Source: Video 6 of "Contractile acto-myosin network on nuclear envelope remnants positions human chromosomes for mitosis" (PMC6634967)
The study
The authors film live human U2OS cells carrying cdk1-as, which are held in G2 with 1NM-PP1 and released to enter mitosis together. They measure how widely the chromosomes are scattered in space around nuclear envelope breakdown, and test what microtubules, actin and myosin II do in this.

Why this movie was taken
It compares cells without microtubules, with and without inhibition of myosin II. Left panel ("Nocod."): a cell in 3.3 µM nocodazole, which depletes microtubules. Right panel ("Nocod.+pnBB"): a cell in the same nocodazole plus 50 µM para-nitroblebbistatin, a myosin II inhibitor. Both also received 0.5 µM MK-1775, a Wee1 inhibitor, to allow mitotic entry. Grey shows SiR-DNA, which stains chromosomes; the matching figure uses z-projections of widefield stacks. One frame every 2 min, played at 600x; no clock is printed, and many file frames are repeats (about 13 distinct). Scale bar 10 µm.

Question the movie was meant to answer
In cells without microtubules, how does the space occupied by the chromosomes change over time, if at all, and does it differ between the two treatments?

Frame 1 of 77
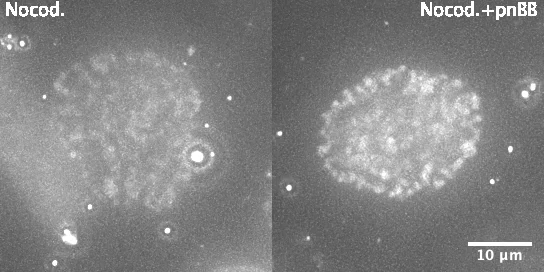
These are two human U2OS cells entering mitosis, seen only through their SiR-DNA-stained chromosomes. Cdk1 normally drives chromosome condensation and nuclear envelope breakdown. Spindle microtubules then capture the released chromosomes through their kinetochores and align them near the cell's middle. Nocodazole should remove that microtubule-based gathering, so any coordinated inward movement must have another source. One candidate is known from other work in U2OS cells: an actin and myosin II network that forms on the cytoplasmic side of the nuclear envelope in prophase and contracts after envelope breakdown (PMC13258745). Para-nitroblebbistatin blocks myosin II's motor cycle, so the second cell tests whether that force matters.

Both cells look to be in prophase or close to envelope breakdown. In the cell with both drugs, condensed chromosomes form a beaded rim around a smooth oval about 26 by 21 µm, as expected when prophase chromatin is still attached to the nuclear envelope, with more chromosomes lying across its upper and lower surfaces in projection. In the nocodazole-only cell, fainter chromosome clumps occupy a similarly broad area, about 23 by 25.5 µm, with a less distinct edge. Its weak signal may reflect poorer staining or focus, so it is not evidence of less condensation. Without an envelope marker, whether either nucleus has already opened cannot be told. The chromosomes in both are still widely spread.

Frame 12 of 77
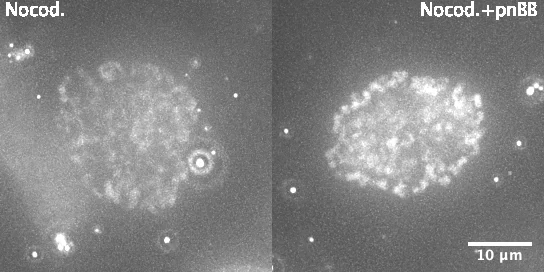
Chromosome condensation continues over these roughly 4 minutes, and in both cells the chromosomes draw together a little. In the cell with both drugs, the beaded rim resolves into thicker, brighter clumps separated by clearer gaps. Its outline begins to lose its smooth oval shape, becoming uneven and slightly dented on one side, while the area inside it falls by about 9%, from both axes. This fits chromosomes losing a taut nuclear envelope as their support, so the envelope may have opened, but a softening nucleus with further compaction would look similar.

In the nocodazole-only cell, the chromosomes are a little more distinct and the area they occupy falls by about 6%. Nearly all of this comes from one edge moving in, which shortens the cluster by a little over 1 µm, while its width hardly changes. The two losses are alike within what blurred edges allow, and the inhibited cell's is no smaller. They therefore show no myosin II-dependent difference yet; condensation itself or early cell rounding could account for both.

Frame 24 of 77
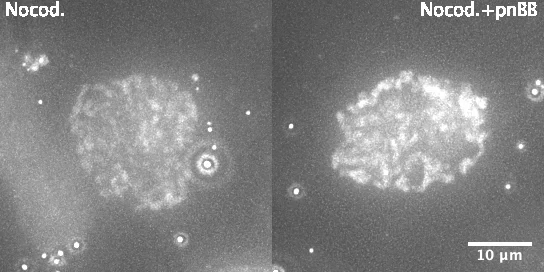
The chromosomes of the nocodazole-only cell now draw inward together, while those of the cell with blocked myosin II stay nearly as spread as before, so a difference is starting to appear. Without myosin II inhibition, the space they occupy falls from about 23 by 24.5 to 20 by 22 µm, a loss of about 17% of its area, nearly all of it in the first 2 minutes. The outer chromosomes also line up along a sharper edge, as if an enclosing surface were pushing them inward. With microtubules depleted, such a quick inward step fits an actomyosin network contracting around the nucleus or its envelope remnants, though neither actin nor the envelope is labelled.

With para-nitroblebbistatin, the chromosomes keep condensing into thicker threads with clear gaps, and the dent in the rim deepens, yet the cluster loses only about 3% of its area. Compaction alone therefore probably does not explain the other cell's faster shrinkage. Differences in mitotic timing, or redistribution along the viewing axis that a flat view hides, remain possible.

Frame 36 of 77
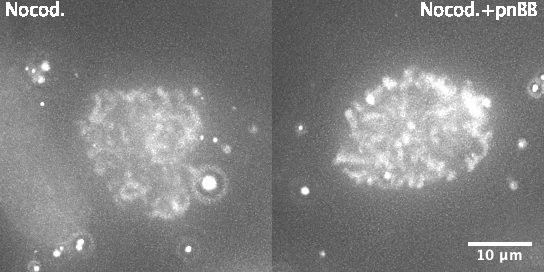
The nocodazole-only cell keeps drawing its chromosomes together, though more slowly, over these roughly 4 minutes, while the cell with blocked myosin II holds its chromosomes in almost the same space. In the first, the chromosome area narrows from about 20 by 22 to 19 by 21 µm and shifts by about 1.5 µm as a whole. One side flattens while the opposite end narrows into lobes of clustered chromosomes. This uneven outline weakens my earlier picture of a smooth enclosing surface: contraction around the nucleus may be stronger on some sides, or the envelope remnants may be folding unevenly.

With para-nitroblebbistatin, the chromosomes change from threads into shorter, rounder clumps, and most still line the rim of an oval about 25 by 19.5 µm. A gap of about 1.5 µm has widened in that rim, leaving a curved chromosome free at one end, which hints that the envelope no longer holds all of them in a continuous layer. Condensation therefore continues without gathering them inward. The growing difference between the cells fits a myosin II-dependent inward force that needs few or no microtubules, although this is one cell per treatment and mitotic timing is not matched by any visible marker.

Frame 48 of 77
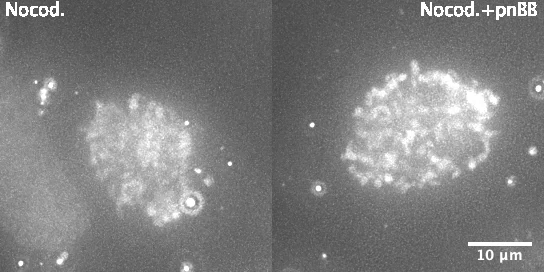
The nocodazole-only cell keeps packing its chromosomes closer, now mainly across one axis. The cluster narrows from about 19.5 to 18 µm, mostly in the first 2 minutes, while its length stays near 20.5 to 21 µm. Its flattened side rounds off, but the lobes at the opposite end persist, and a ring-like group of chromosomes there barely moves. Contraction therefore still looks uneven: actomyosin may press harder on some sides, or envelope remnants may resist locally. The more blended interior fits chromosomes overlapping as they crowd, although focus could add to this.

With myosin II blocked, the chromosomes keep an oval of about 25 by 20 µm, and their further resolution into distinct short bodies shows that condensation alone does not gather them. One chromosome now projects about 1.5 µm beyond the rim. Together with the gap that remains in the rim, this suggests that the envelope no longer confines the chromosomes there and has probably opened, so a still-intact nucleus becomes a less likely explanation for the lack of shrinkage.

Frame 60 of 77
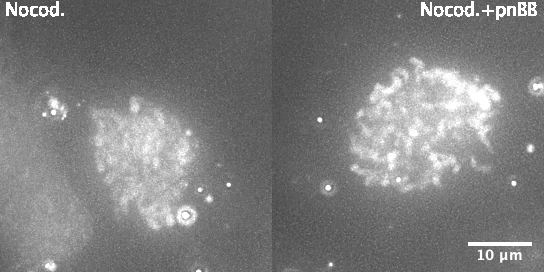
The nocodazole-only cell has nearly stopped drawing its chromosomes inward. Over these roughly 4 minutes the cluster narrows by less than 1 µm, to about 17 by 21 µm, and shifts by under 1 µm as a whole. Inside it, the ring-like group loses its outline and the interior becomes more even, so chromosomes probably still rearrange and overlap, though blur may contribute. Contraction may be fading, or may now be balanced by crowded chromosomes resisting further packing.

With myosin II blocked, the rim comes apart further at its existing gap. The curved chromosome arc beside it bends outward, then breaks, leaving a notch and a small chromosome piece about 2 µm from the arc. This supports local loss of envelope support, since an intact nuclear surface should keep the rim continuous. The opposite end moves inward by about 1 µm, but the cluster widens slightly across its other axis, so its area falls by 3% at most: the chromosomes are rearranging more than gathering. They remain much more widely spread than in the nocodazole-only cell.

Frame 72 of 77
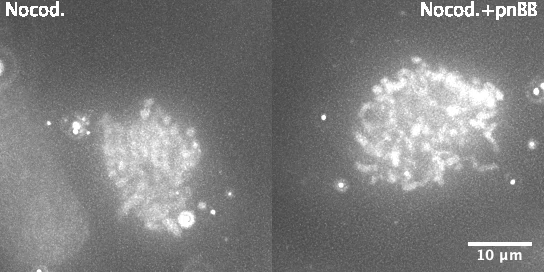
Gathering has largely run its course in the nocodazole-only cell. Over these roughly 4 minutes its chromosomes narrow by about 1 µm at most, to nearly 16 µm, while their length stays at 21 to 21.5 µm and the whole cluster drifts sideways by about 1 µm. Single chromosomes now stand out as short bodies along its edge, and a few project at both ends. Any remaining inward force therefore no longer holds a smooth boundary, perhaps because envelope remnants and their actomyosin are dispersing; in other U2OS cells the network stays on the remnants for only 10 to 15 min after envelope breakdown (PMC13258745). Continued condensation and better focus would also make these bodies clearer.

With myosin II blocked, the chromosomes shorten and round up further but still spread across about 23.5 by 21 µm, many of them along the old rim. The separate piece stays in place about 2 µm from the main mass; a faint signal between them barely exceeds the surrounding haze, so a link cannot be shown. The notch persists, yet the cluster does not collapse, which suggests that losing peripheral support does not by itself gather chromosomes.

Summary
Condensed chromosomes begin mitosis spread over the nuclear surface and must be gathered before they can be captured reliably. Spindle microtubules later align them, but in other work on U2OS cells an actin and myosin II network on the nuclear envelope contracts after envelope breakdown and reduces their scatter even without microtubules (PMC13258745).

Both cells start with widely scattered chromosomes, occupying about 23 by 25.5 µm in nocodazole alone and 26 by 21 µm with para-nitroblebbistatin. The nocodazole-only cell gathers its chromosomes fastest between about 4 and 6 min, reaching 20 by 22 µm at 8 min. It then narrows mainly across one axis, to about 17 to 18 µm by 16 to 20 min, and has nearly stopped by 24 min, at about 16 by 21.5 µm.

In the cell with blocked myosin II, chromosomes shorten into distinct bodies but keep much of their original rim. A gap opens in the rim between about 6 and 12 min, one chromosome projects beyond it by 16 min, and the arc beside the gap breaks by 20 min to leave a notch, suggesting envelope loss. They still spread over about 23.5 by 21 µm at 24 min.

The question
Without microtubules, the chromosomes still gather, and much less when myosin II is blocked. The area they occupy falls by roughly 45% in the nocodazole-only cell, mostly in the first 16 min, but only by about 10 to 15% with para-nitroblebbistatin, most of that in the first 4 to 6 min. Frames 1, 24, 36 and 60 show the divergence; frame 72 shows that it persists.

The difference between these two cells is clear, but the movie answers the question only partly. It shows one cell per treatment, has no marker for envelope breakdown to align their timing, and its flat view hides changes in depth. A second nocodazole cell in the study's Video 1 also gathers, by roughly 45% of width times length in 24 min, though more steadily. A myosin-inhibited cell with microtubules, in Video 5, gathers strongly, so the inhibitor alone does not hold chromosomes apart. The movie supports a myosin II-dependent force but shows neither actin nor myosin. The drug also reaches the cortical myosin II that rounds the cell; in later work, inhibition confined to the nucleus still weakened the shrinkage, with or without nocodazole (PMC13258745).

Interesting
1. In the nocodazole-only cell, length stays near 21 to 22 µm after 8 min while width keeps falling. Contraction may be uneven, or cell shape or adhesion may resist it along one axis. I am moderately sure of the asymmetry, less of its cause. Imaging actin, envelope and cell outline in 3D, or on round micropatterns, would test this.

2. With myosin II blocked, many chromosomes keep their rim arrangement after the gap and notch open, and a piece freed at the notch stays nearby. They may remain tethered to envelope remnants or simply lack a force to move them. I am fairly sure of the arrangement, unsure of tethering. Labelling lamin and an inner membrane protein, then releasing chromosomes by laser cutting, would separate these.

3. Both cells lose area in the first 4 min, about 6% in nocodazole alone and 9% with the inhibitor. Afterwards the inhibited cell mainly changes shape, shortening on one axis and widening on the other. Condensation, rounding or residual myosin activity could explain the early loss; confidence is low. Condensin depletion and inhibitor dose series, measured in 3D, would help.

